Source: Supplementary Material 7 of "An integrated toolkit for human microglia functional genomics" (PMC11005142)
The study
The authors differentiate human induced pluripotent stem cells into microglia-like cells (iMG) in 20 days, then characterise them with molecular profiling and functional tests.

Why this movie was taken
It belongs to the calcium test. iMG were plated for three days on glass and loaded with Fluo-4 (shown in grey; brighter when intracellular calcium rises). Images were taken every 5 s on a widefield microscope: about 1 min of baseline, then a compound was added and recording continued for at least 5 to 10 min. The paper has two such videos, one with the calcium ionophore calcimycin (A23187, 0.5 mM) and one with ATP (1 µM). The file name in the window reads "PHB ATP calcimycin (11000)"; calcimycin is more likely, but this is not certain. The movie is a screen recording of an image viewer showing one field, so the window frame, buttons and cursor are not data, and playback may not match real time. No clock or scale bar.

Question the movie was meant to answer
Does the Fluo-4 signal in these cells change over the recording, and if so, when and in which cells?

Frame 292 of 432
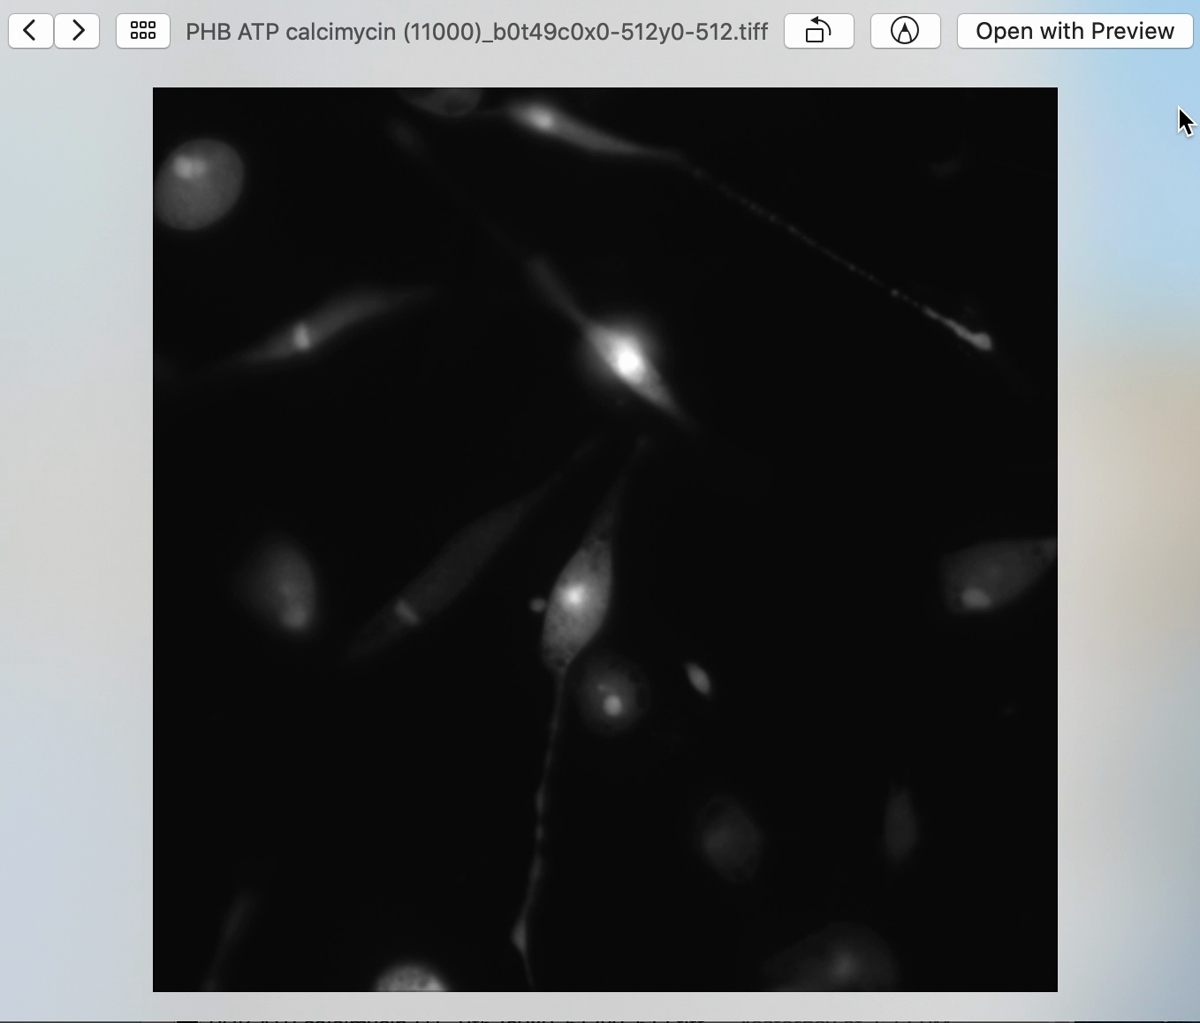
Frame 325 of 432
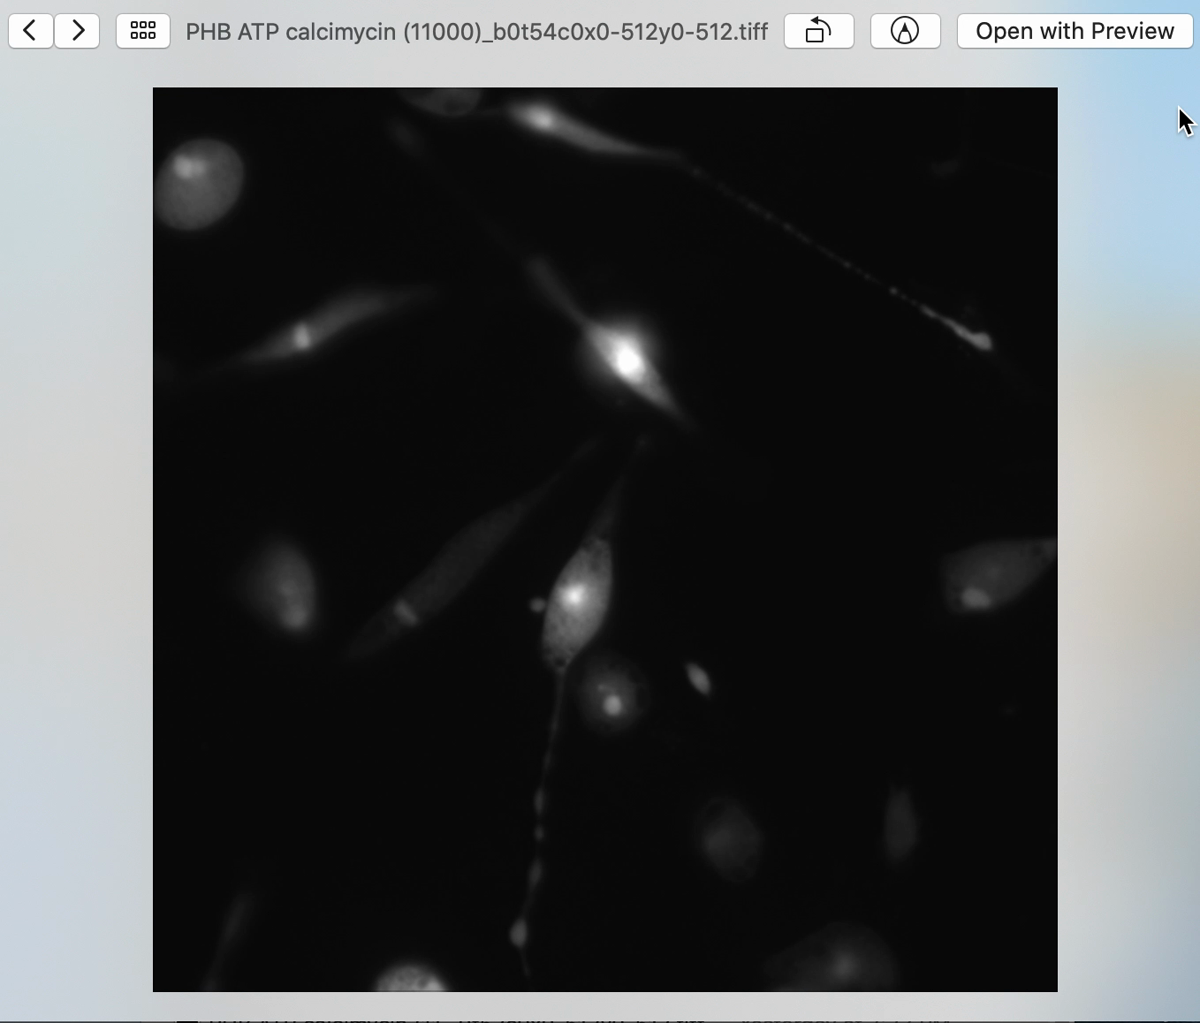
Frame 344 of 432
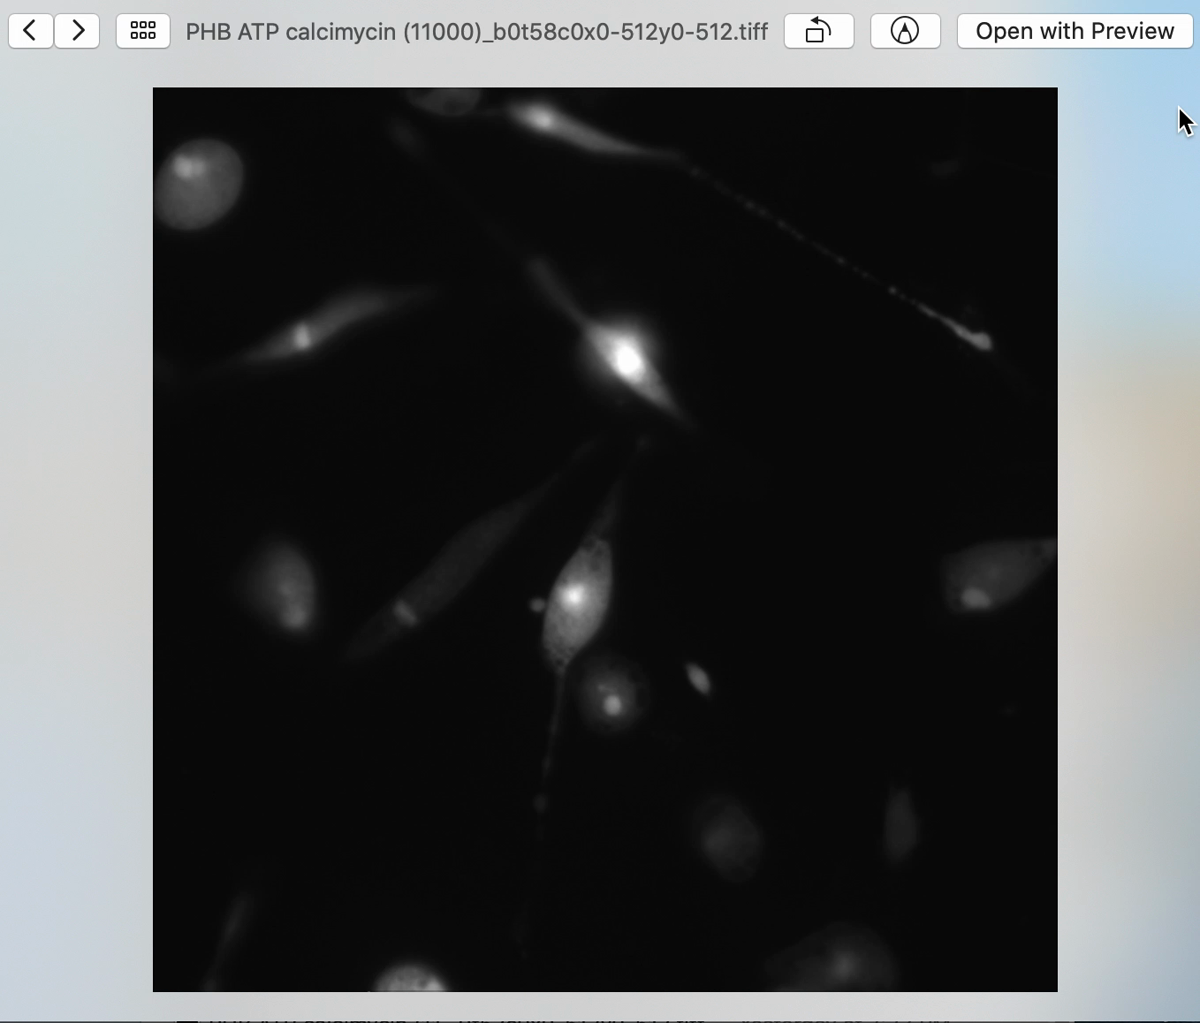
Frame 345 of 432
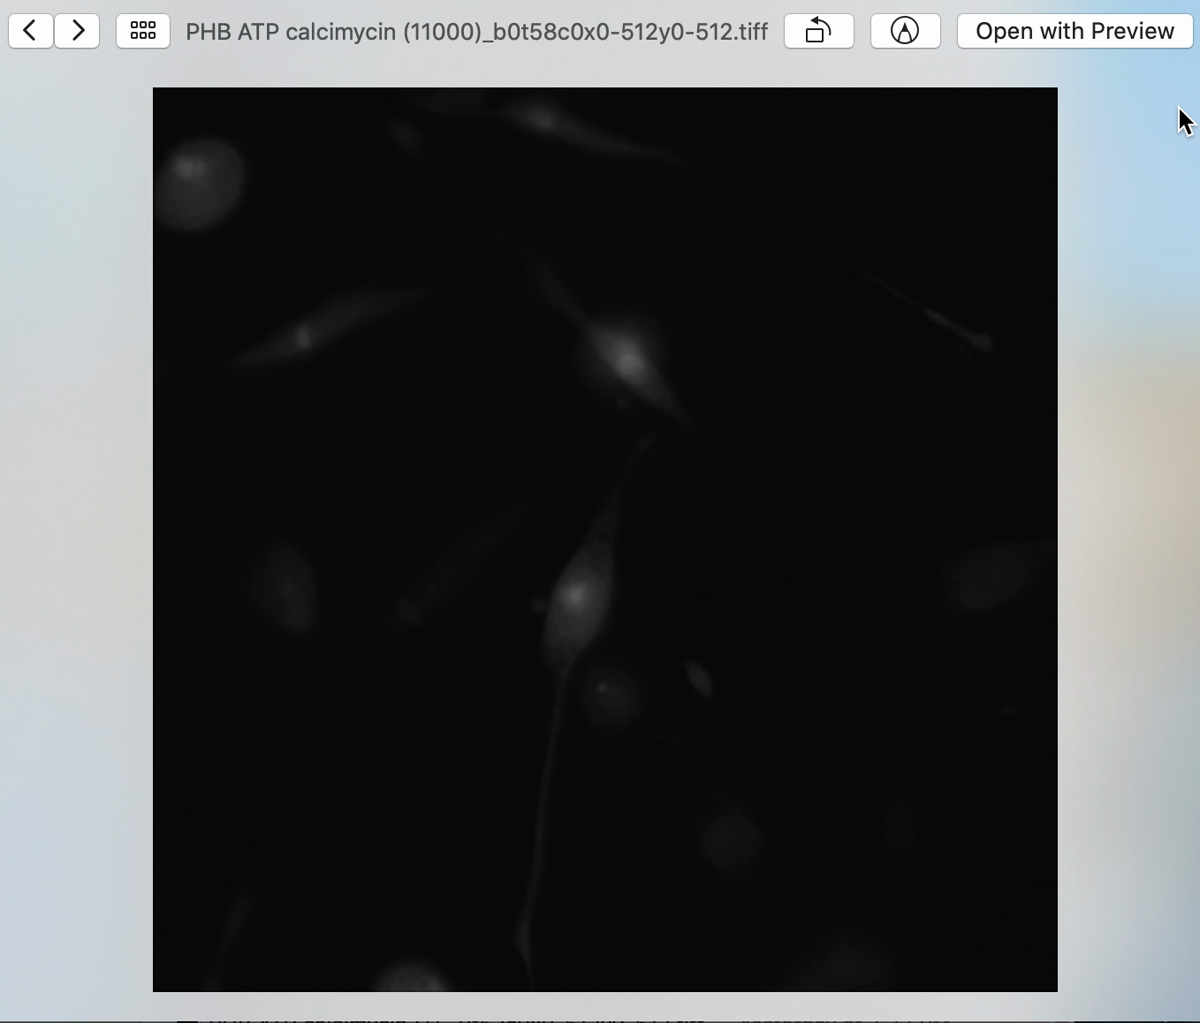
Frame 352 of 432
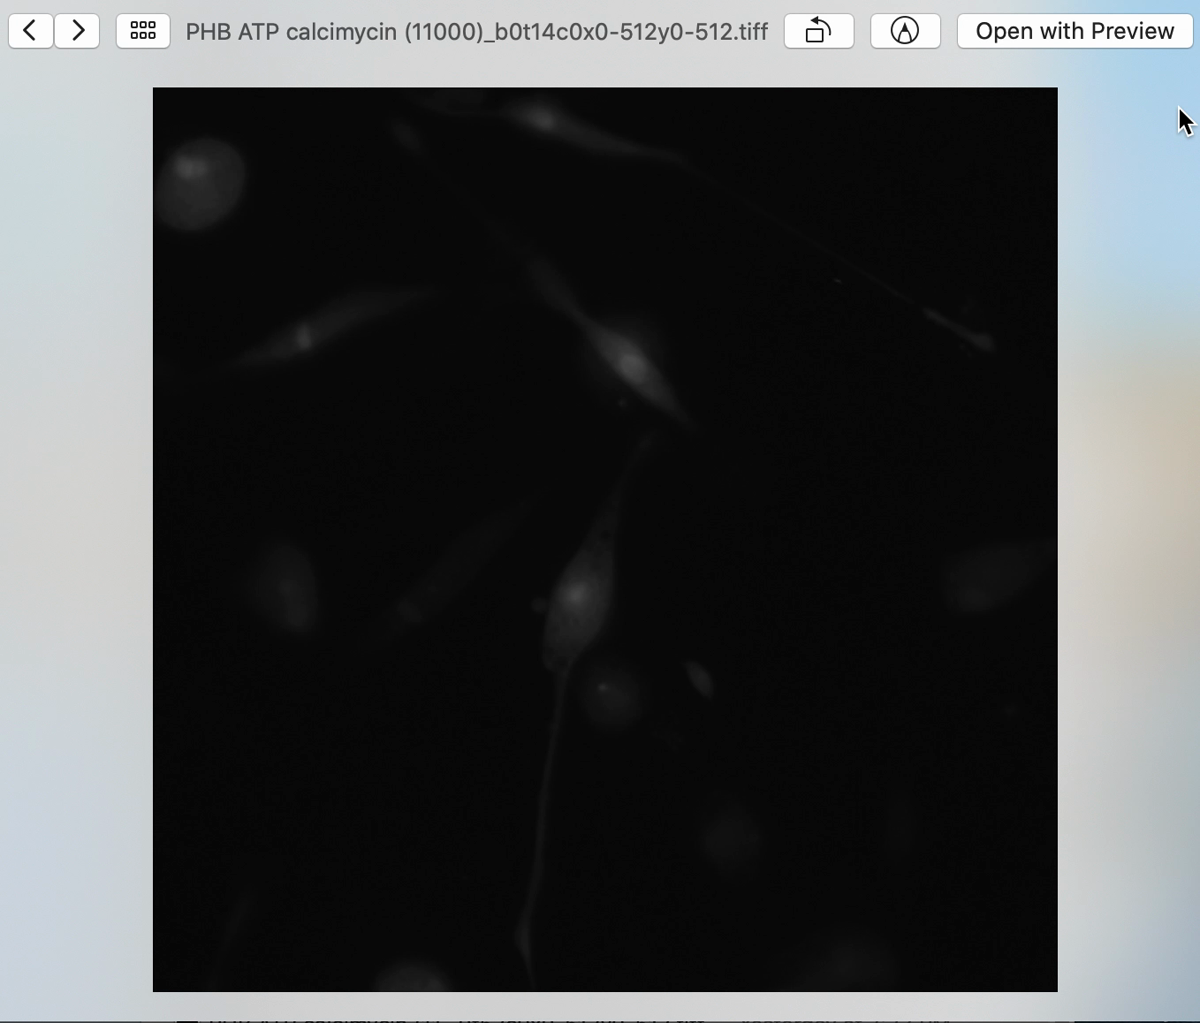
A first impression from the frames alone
Beaded process loses Fluo-4 from the tip inward while its soma stays loaded. Seen: the terminal swelling fades first, then the outer beads, within a few acquisitions (titles t54 to t58). The soma keeps its signal, one weak bead near it persists, and the beads fade in place. Inference: the membrane failed near the tip, and the narrow necks or resealing isolated the soma, so beading may act as a fire-break that sacrifices a process to save the cell body. Lifting out of focus or a local calcium collapse is not excluded, and the recording stops before the soma's fate is known.

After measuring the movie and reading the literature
One beaded cell process empties, far end first
In one microglia-like cell with rising calcium signal, a thin process rounded up into beads and its outer part then lost nearly all its dye over about 20 seconds while the cell body stayed bright, which probably means the membrane of the process burst, although no leak test was done.

Which tests are missing matters most here. Whether the membrane broke needs an impermeant dye or an inert dye, and neither exists. The event is one process: of two clearly beaded processes in this movie one emptied, and the other movie shows none. The compound is also uncertain.

Within that limit the observation is real. The lower process of the central cell changes from a smooth tube into a string of beads as Fluo-4 rises. The first reader's interval holds three images, t54, t56 and t58. At t56 the terminal swelling is at 0.41 of its t54 peak, the next beads at 0.44 and 0.65, and the fourth at 1.06. At t58 they are at 0.08, 0.05, 0.10 and 0.44, with about 0.8 nearer the soma. Loss runs from the far end inward, although the terminal swelling and its neighbour fall together. The soma keeps rising.

Dye loss is the likeliest meaning. The three outer beads end at 0.2-0.3 of their own resting brightness, and the whole outer stretch at about 0.27, below what a return to resting calcium should leave; the beads nearer the soma remain above rest. Defocus fits badly: enough blur to hide the terminal swelling would spread a halo of about 2 grey levels, where 0.14 is seen, and would hide the fourth bead too. None of 25 maxima along the second beaded process faded comparably. All four beads rounded before emptying, but only two of four gained estimated volume, so osmotic swelling is not established.

The 'fire-break' idea is not supported. The fourth bead lost more than half its signal in the last interval, and nearer beads had begun to dim, so loss was still advancing when the recording ended. A large soma with a thin outlet would stay bright for a long time without any protection (rough estimate). Narrow necks may slow loss, since a simple tip leak fits the last profile poorly, but separate leaks in several outer beads would look the same.

The source paper does not mention the event in its text or viewable figures. Its plots use maximum intensity, which would miss it. Fig. S5D and the pictures in Ext. 4-5 could not be opened. The nearest known result is rupture of calcium-rich axonal spheroids, with related bursting of axon swellings and distal-first terminal injury. What is left as new is one microglia-like cell. It is chiefly a caution that a late fall in Fluo-4 might be lost dye and not recovered calcium.

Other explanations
1. Local calcium fall with the dye retained (about 12%). For: Fluo-4 reports calcium, and B1 to B0a stay above resting signal. Against: outer beads fall well below resting brightness while the soma rises. Beads and necks redistribute volume, so the comparison with t0 is not exact, but the whole outer stretch is also at 0.27 of t0 (4303 of 15816).
2. Lifting out of focus (about 6%). For: the tail retracts and T shifts. Against: a blur strong enough to cut T to 0.07 predicts a halo of about 2.2 grey levels beside it, against 0.14 observed, and would cut B1 to about 0.06, against 0.44 seen (Gaussian blur of screen values, so approximate).
3. Dye drawn back toward the soma (about 5%). For: the soma gains a little. Against: beads nearer the soma lose signal too; the gain is no more than its ongoing rise.
4. Display, bleaching or splice (about 2%). Against: neighbouring structures in the same images are stable or rising.
5. Narrow necks slowing the loss (can coexist with leakage). For: the t58 profile is poorly fitted by simple diffusion from a leaking tip (rms 0.16) and better by an emptied outer zone with a front near B2 (rms 0.06; six points, one more parameter). Separate leaks in several outer beads fit equally well.

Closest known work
Nearest: PMC7508847 (opened): injured sympathetic axons form calcium-rich spheroids that grow and rupture, releasing contents, tested with dextran. Same: calcium-bright beads that then empty. Differs: neurons, after axotomy, with rupture actually tested. 
PMC8612704 (opened): axon swellings first keep GFP and exclude dextran, later fragments hold dextran and no GFP.
PMC7614209 (opened): complement pores at motor nerve terminals; retrograde calcium wave, distal swelling and fragmentation, large bundles not swollen or fragmented. Same distal-first pattern, different trigger.
PMC12502544 (opened): dendritic beads hold high calcium and stop spread of calcium signals; not membrane loss.
Left as new: only the cell type (one human iPSC-derived microglia-like cell) and the image-by-image order of loss. Nine title-and-abstract searches found no microglial or macrophage case; that is a limited search.

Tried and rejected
My first draft said the beads swell before loss; a volume proxy supports that in only 2 of 4 beads, so it is narrowed to rounding. It also said all signal fell below baseline; that holds for three of six beads. Box sums with off-centre regions were replaced by boxes on the bead peaks and then bead-tracked boxes. In a check wide windows and the whole-distal sum went negative from background bias (B3 wide -1124, distal -2841); they are not used as evidence against defocus and were replaced by a tube-following sum and a blur simulation. Fixed boxes show B1 at 0.82 at t56, tracked boxes 0.96: B1 had barely changed by then. t55 and t57 could not be recovered from cross-fades. A halo of leaked dye was sought and not established. The glow at t22 is a transient at the left edge, seen in one sampled image.

